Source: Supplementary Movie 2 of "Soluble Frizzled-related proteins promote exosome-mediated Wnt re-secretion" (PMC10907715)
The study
The authors use cultured cells and Xenopus embryos to ask how Wnt-binding proteins, such as secreted Frizzled-related proteins (sFRPs), relate to other ways in which Wnt is carried between cells.

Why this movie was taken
It follows Wnt3a live in a co-culture of two cell types. Mouse L cells make GFP-tagged Wnt3a (green); HEK293 cells make sFRP2, which has no fluorescent tag. They were mixed 6:4 (L to HEK293) and grown for 2 days. The view shows a colony of sFRP2-expressing HEK293 cells surrounded by GFP-Wnt3a-producing L cells. The dye FM 4-64 FX (magenta), a lipophilic probe that fluoresces on binding cell membranes and is quickly taken up by endocytosis, was added to the living cells, and time is counted from its addition. Confocal imaging, single panel, one image per minute; the printed clock runs from 1 to 31 min. Scale bar 50 µm.

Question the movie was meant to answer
Where is GFP-Wnt3a found in and around the sFRP2-expressing cells, and does its position change over about half an hour?

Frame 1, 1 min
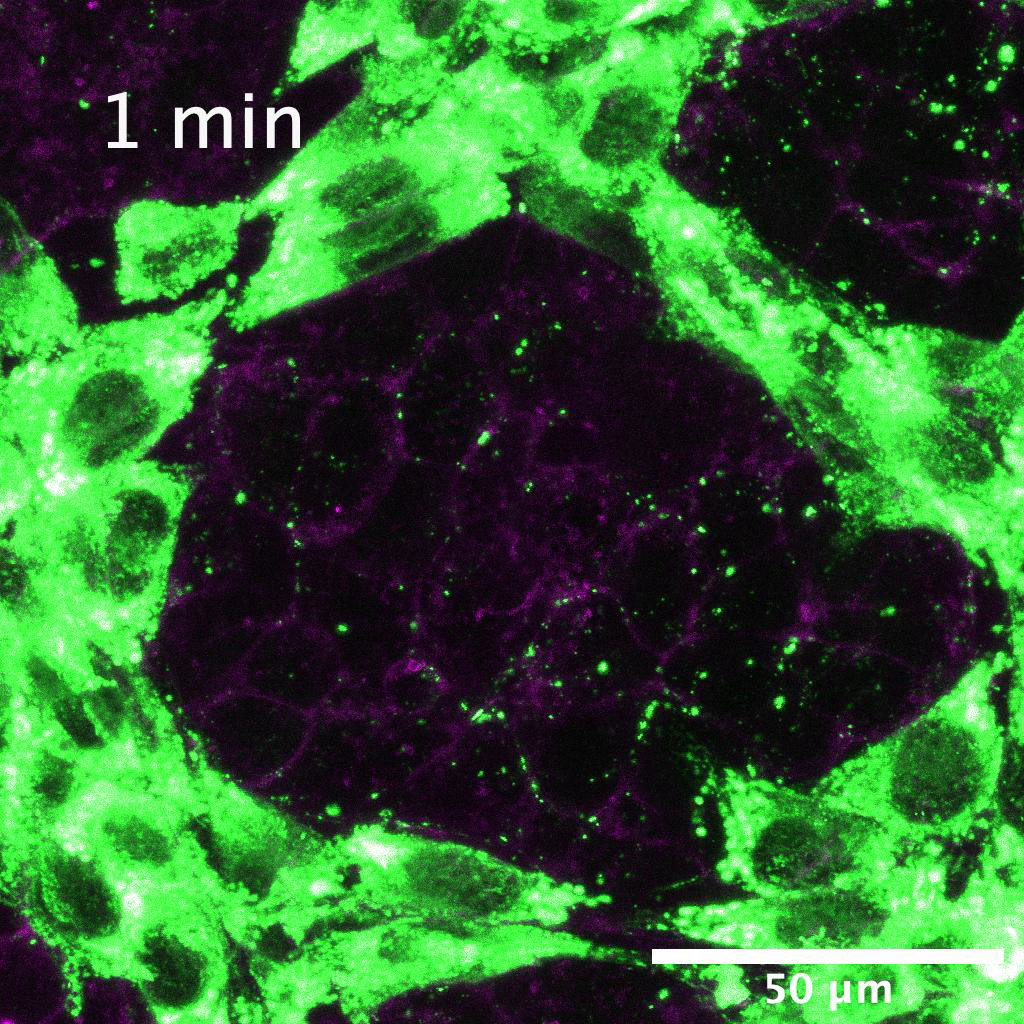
The L cells are the Wnt source here, and the HEK293 colony they enclose makes sFRP2 but no GFP-Wnt3a of its own, so GFP inside the colony most likely came from its neighbours. From other work, Wnt3a is acylated in the ER by Porcupine and carried to the surface by Wntless. Its lipid makes it poorly soluble, so it tends to stay on membranes and heparan sulfate proteoglycans unless a carrier, such as an sFRP, shields it. The experiment asks where the Wnt settles among sFRP2-producing cells, and whether it stays there or is internalised. FM 4-64 inserts into exposed plasma membrane and enters cells by endocytosis, so it both outlines cells and times uptake.

After two days together, Wnt transfer is already established. The L cells are filled with GFP-Wnt3a around darker nuclei, consistent with a heavily loaded secretory pathway. The HEK293 cells carry only discrete puncta, some tens of micrometres from any visible L cell and several strung along cell borders, which suggests Wnt held at cell surfaces or between cells. Other puncta cannot yet be assigned to surface or interior. At 1 min FM 4-64 only faintly traces HEK293 borders, so labelling has just begun and this frame gives the baseline for later uptake.

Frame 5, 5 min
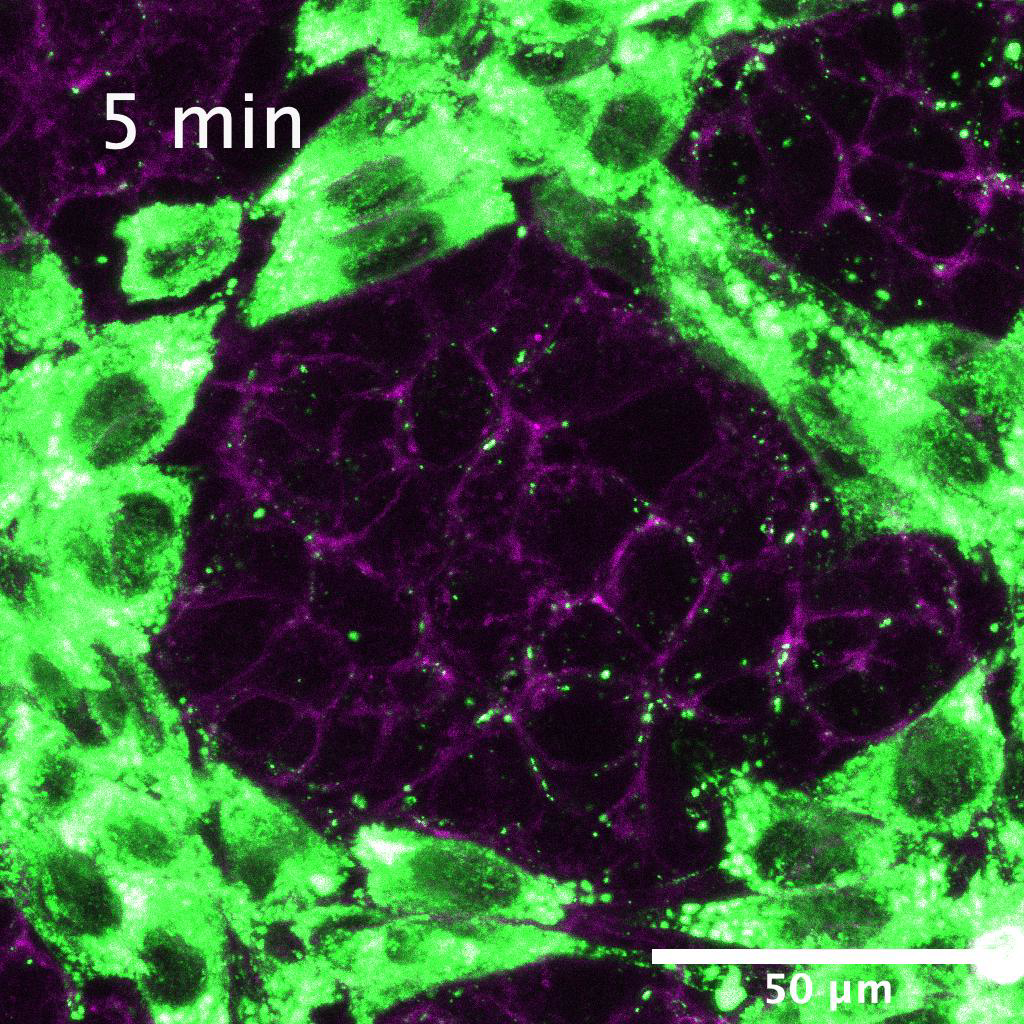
FM 4-64 has now spread through the clefts between HEK293 cells and inserted into their plasma membranes, so the colony resolves into individual outlined cells. The outlines appear mostly between 1 and 2 min and strengthen more gradually afterwards, most strongly where several cells meet and more membrane probably lies together. The dye's rapid arrival deep in the colony shows that these narrow spaces are open to the medium, a route that soluble sFRP2-bound Wnt could also use.

This firms up the earlier assignment: many GFP-Wnt3a puncta lie on FM 4-64-marked borders, including beaded rows and an elongated deposit that holds its place throughout. Wnt is therefore probably retained at surfaces or between cells, although confocal resolution cannot separate these from endosomes just beneath the membrane. Puncta inside the outlines mostly lack FM 4-64; they may be endosomes that formed before the dye was added. A single dye-only dot inside a cell near the top of the colony appears at about 4 min and may be early uptake, but widespread uptake is not yet clear.

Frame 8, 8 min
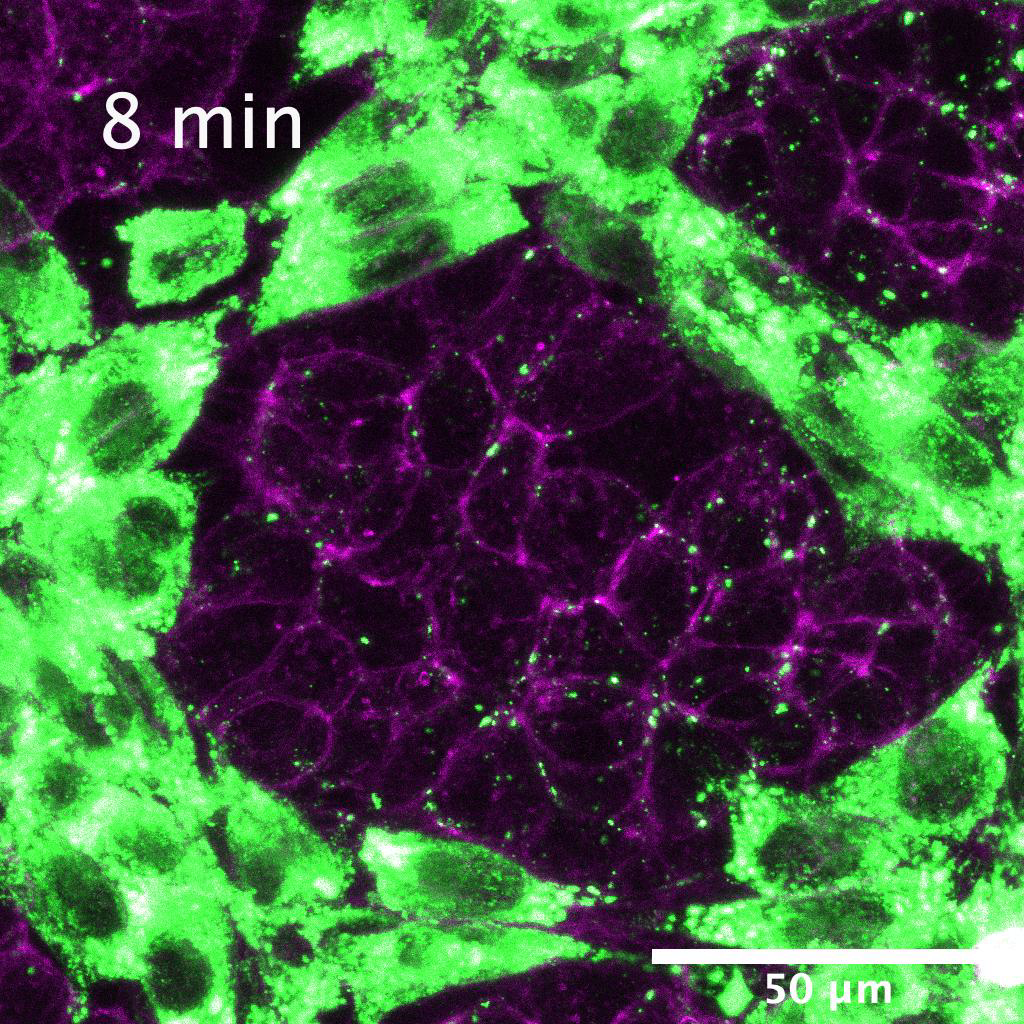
The HEK293 cells are probably internalising more FM 4-64. Their outlines continue to brighten gradually, and by 7 to 8 min small dye-positive dots are clearer inside several outlines, where few could be made out at 5 min. A few minutes is a plausible time for dyed plasma membrane to reach early endosomes. However, the whole field drifts by about 1 µm between 5 and 8 min, so some dots may be new to the section, and membrane folds cut by the section could look similar.

GFP-Wnt3a does not visibly follow this wave. The elongated deposit and the beaded rows remain on the dye-marked borders, and most of the new dots carry no clear GFP. Much of the border Wnt is therefore a slowly exchanging pool, perhaps bound to proteoglycans, sFRP2 or receptors, rather than cargo swept in with bulk membrane. GFP puncta inside the outlines still mostly lack dye, as expected if they were taken up earlier and have not yet met newly formed endosomes. Slow uptake, or Wnt amounts too small to detect, remains possible.

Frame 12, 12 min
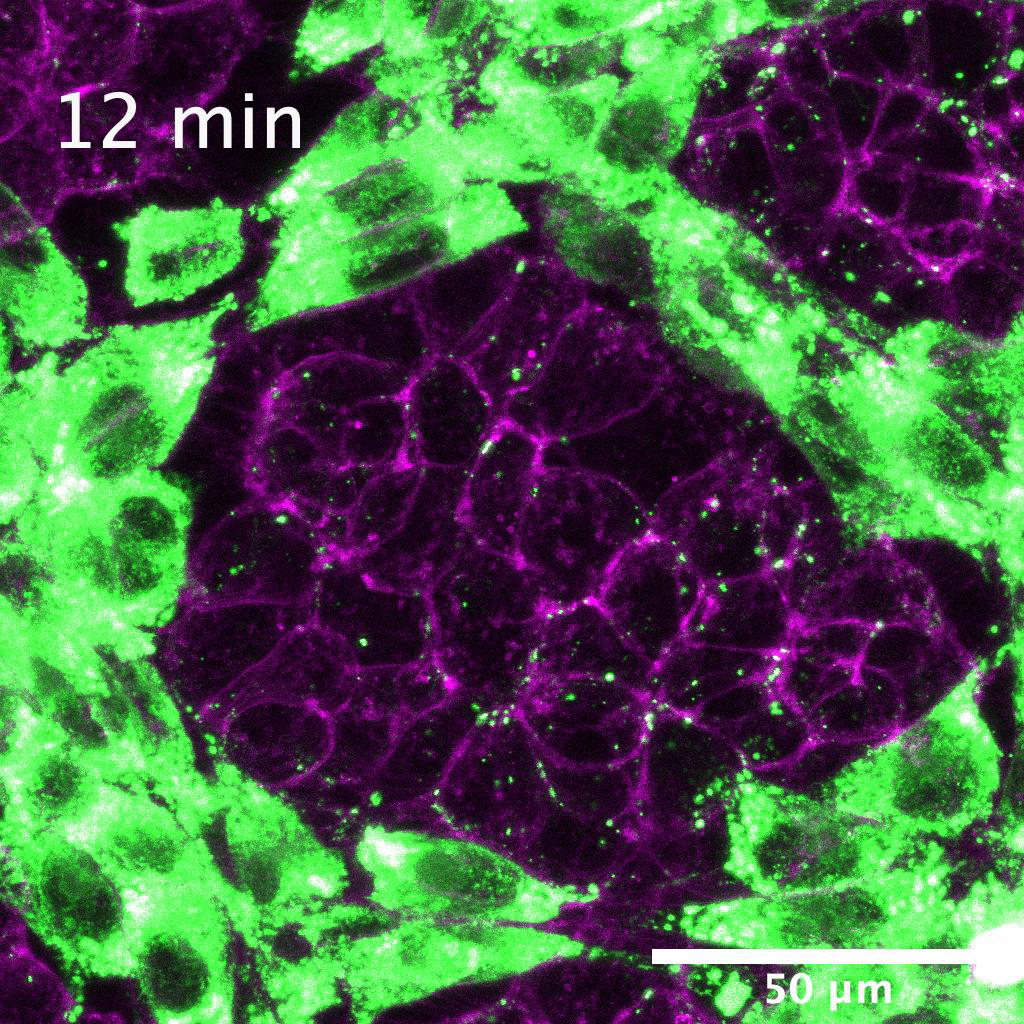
The HEK293 cells keep internalising FM 4-64: dye-positive dots become brighter and more numerous inside many outlines, while the outlines themselves strengthen further. Plasma membrane labelling and endocytosis therefore now run in parallel, with no sign that the surface is being depleted of dye.

At least one internal GFP-Wnt3a punctum shares a place with the dye. Near the L cells, it comes into view only at about 8 min, already next to dye signal, and carries strong dye from 9 through 12 min. The field was still drifting as it appeared, so it probably entered the optical section already labelled rather than gaining dye while watched. An endosome holding both cargoes would explain it, although a folded membrane could too. The punctum beside it stays dye-poor, so mixing is uneven.

The elongated deposit and the main beaded rows persist on cell borders, supporting a slowly exchanging Wnt pool. A large GFP punctum on the border of a central HEK293 cell, on the side facing the L cells, also still sits on dyed membrane, which looks double here, perhaps two apposed surfaces or a fold. Greater overlap of border Wnt with dye probably reflects stronger labelling of the surrounding membrane.

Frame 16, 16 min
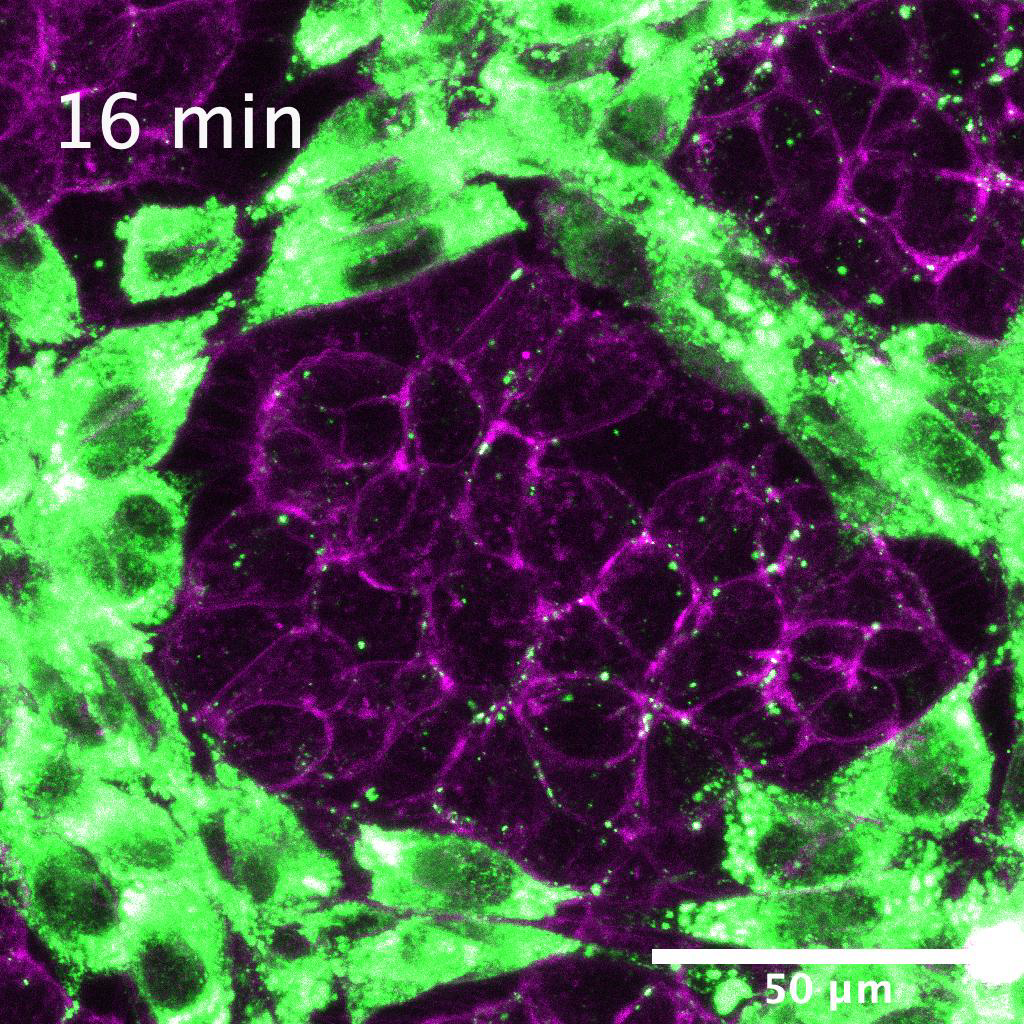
One HEK293 cell now appears to be starting to take GFP-Wnt3a in. The large GFP punctum on the border of the central cell stays on FM 4-64-marked membrane through 15 min, but at 16 min it lies about 1.3 µm to the inside, with dye still on it. Plasma membrane carried inward with its Wnt cargo would look like this. The cell outlines also change from about 14 min, as the field drifts back toward its starting position, so a shift of the border within the optical section is not yet excluded.

Most visible Wnt does not do this. The elongated deposit and the beaded rows stay on dye-marked borders, so that pool turns over slowly, if at all, on this timescale.

Inside the outlines, some dye-positive dots disappear and others persist, with no clear net gain; with the optical level changing, a plateau in endocytosis cannot be inferred. The dye-positive Wnt punctum seen earlier nearer the L cells fades at 14 to 15 min, together with this drift, so it probably left the section. Several other internal GFP puncta stay nearly in place and dye-poor, perhaps in older endosomes or lysosomes that newly internalised membrane has not reached.

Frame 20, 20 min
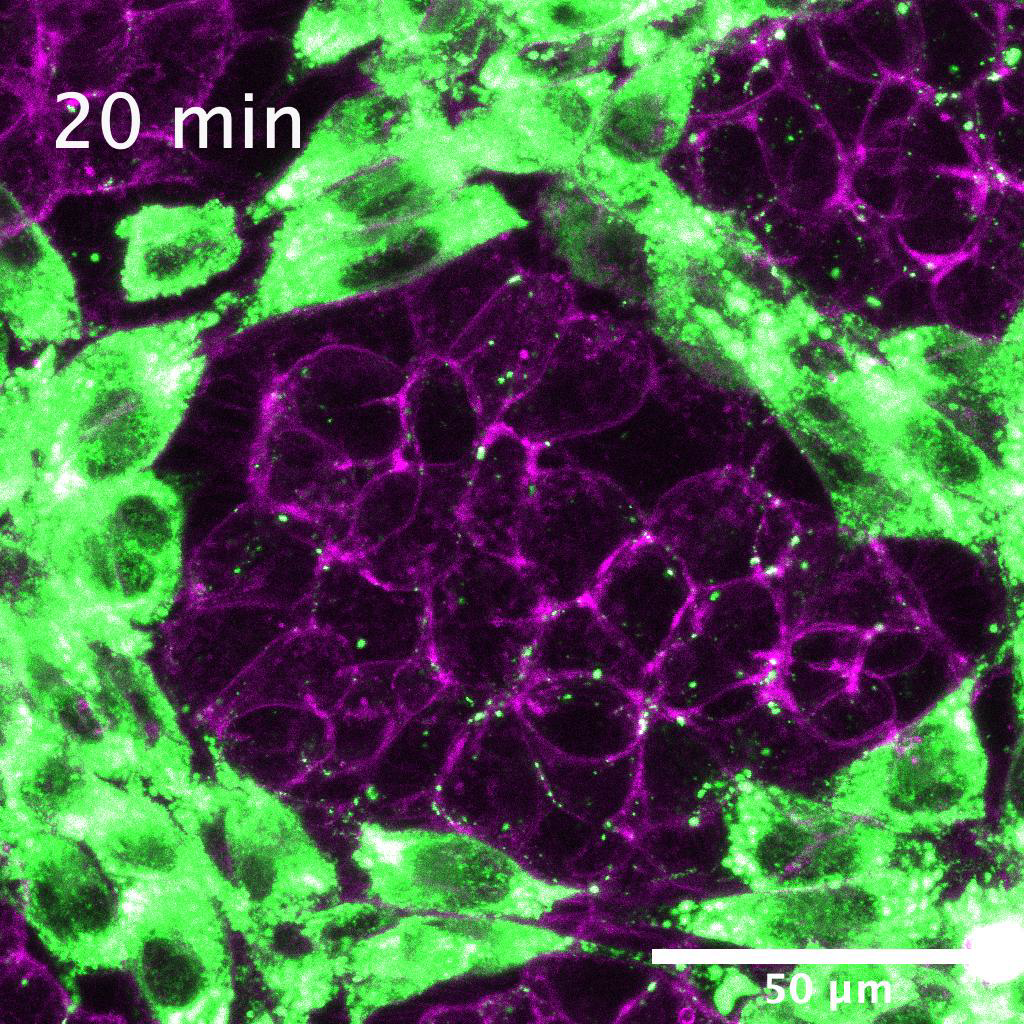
The central HEK293 cell carries its GFP-Wnt3a punctum further from the border: about 1.6 µm inside at 17 min and about 2 µm by 19 to 20 min. The punctum keeps a clear FM 4-64 signal after parting from the border, whereas a similarly bright internal punctum in the neighbouring cell has little. Endocytosis of surface Wnt together with dyed membrane explains this best. Retreat of the border from a fixed punctum is less likely but could contribute.

This is selective rather than bulk uptake. The elongated deposit and the main beaded rows remain on dye-labelled borders, although the deposit starts to turn and shorten slightly. Such Wnt is probably anchored or confined between cells, although balanced arrival and loss could also keep a row looking the same. Several other internal GFP puncta stay dye-poor.

Dye-positive material persists inside the cells, including a bright dot with little GFP near the top of the colony. The border that sharpened earlier within the upper-left group fades by 18 to 20 min, while neighbouring outlines become rounder and their interiors darker. A slightly different optical level or a membrane fold explains this better than rapid loss of a cell boundary.

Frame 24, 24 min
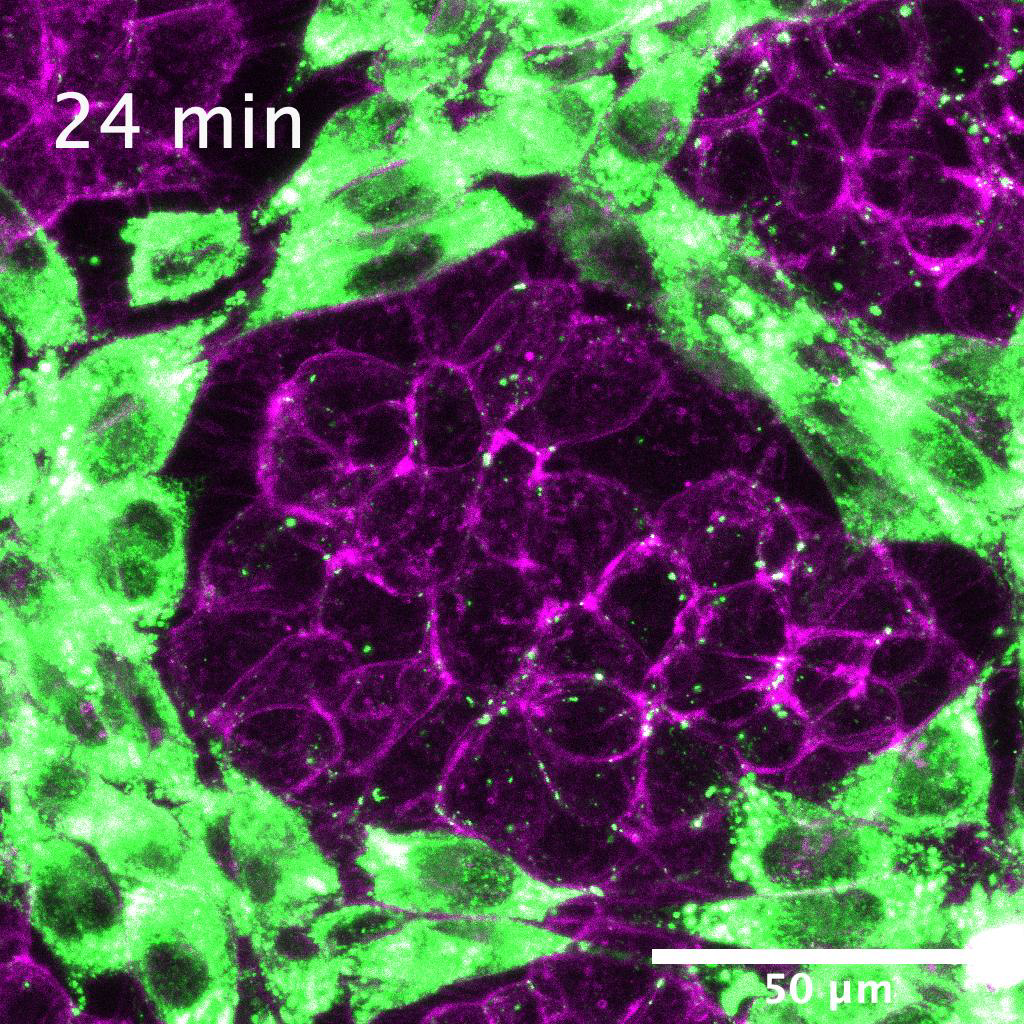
The HEK293 cells leave most border GFP-Wnt3a in place while more FM 4-64 appears inside them. By 24 min the cytoplasm of many cells, including the broad ones on the side near the L cells, shows more dye-positive dots and haze, consistent with endosomes still accumulating dyed membrane. The bright dye dot near the top of the colony persists with little GFP.

Part of this gain probably comes from a changed optical level. The field drifts again from 22 min, a border reappears within the upper-left group between 22 and 23 min, and extra boundaries appear in the separate HEK293 colony. The change is informative: the Wnt punctum that left the central cell's border is still about 2.5 µm inside, with dye, so its inward position is not just a feature of one focal level. A dye-positive Wnt punctum also returns at 24 min near where one was lost at 14 to 15 min, supporting an endosome that had left the section.

The elongated deposit, now somewhat shorter, and the main beaded rows remain on dye-marked borders. Other internal GFP puncta stay dye-poor, including one that resolves into a close pair from about 21 to 22 min, so Wnt uptake remains limited to a few puncta.

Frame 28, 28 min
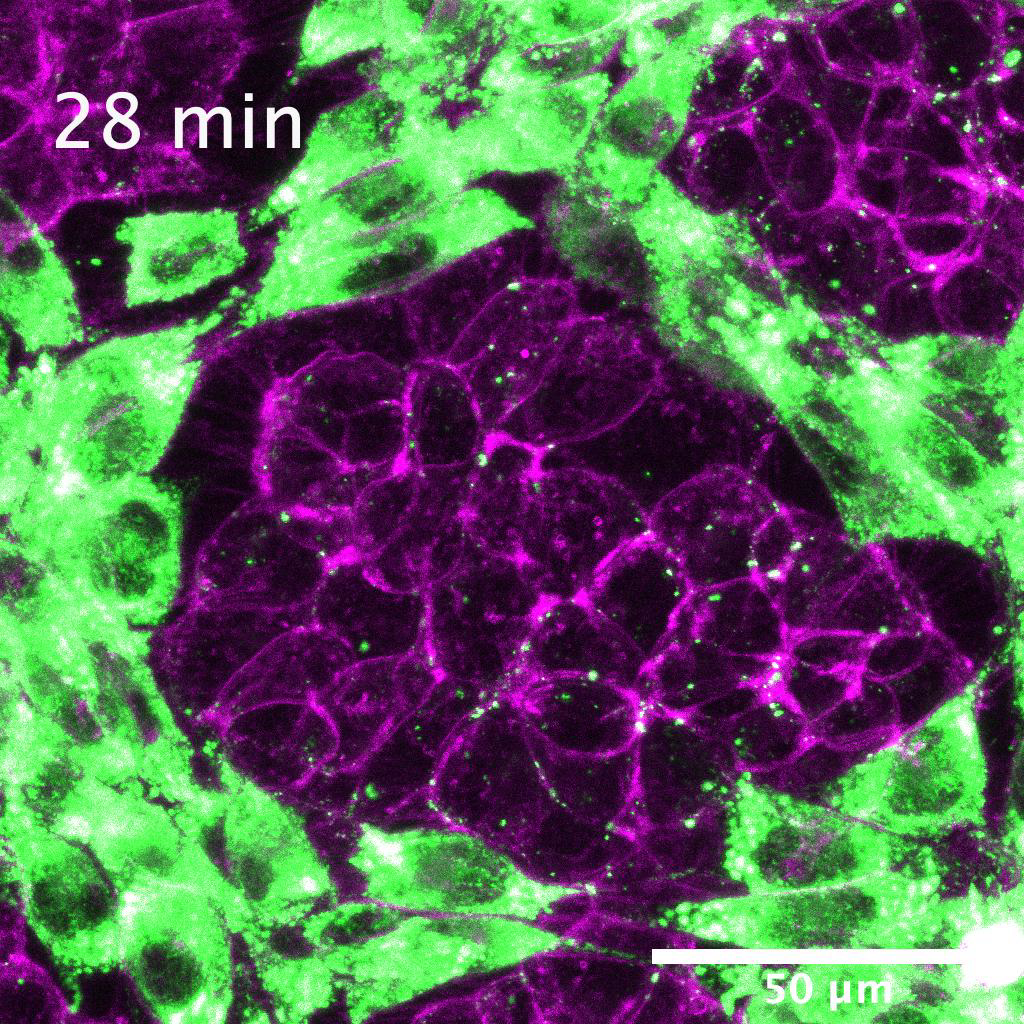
The central HEK293 cell keeps the GFP-Wnt3a punctum it took from its border: at 28 min it lies about 2 µm inside, still with FM 4-64, having moved little relative to the border since 20 min. It has probably settled in an endosome under the cell surface.

Most border Wnt has not followed. The beaded row between the large lower cells and the formerly elongated deposit remain on dye-marked membrane, so this Wnt is internalised far more slowly than the membrane around it. The deposit is now turned and almost round without an obvious loss of GFP, as if its parts had compacted or tilted. Proteoglycans or sFRP2 complexes could hold such Wnt, but the movie cannot identify the anchor.

Internalised dye stays high although the field is nearly back in position, so much of the recent gain was probably real. A small ring lies inside a central cell, and a ring about 2 µm wide has been moving near the colony's rim since 25 min; both would fit dye in the limiting membrane of enlarged endosomes. Many internal GFP puncta remain dye-poor.

One GFP punctum in the upper-left group is visible through 27 min but not clearly at 28 min. Outlines shift there too, so it more likely left the optical section than was degraded.

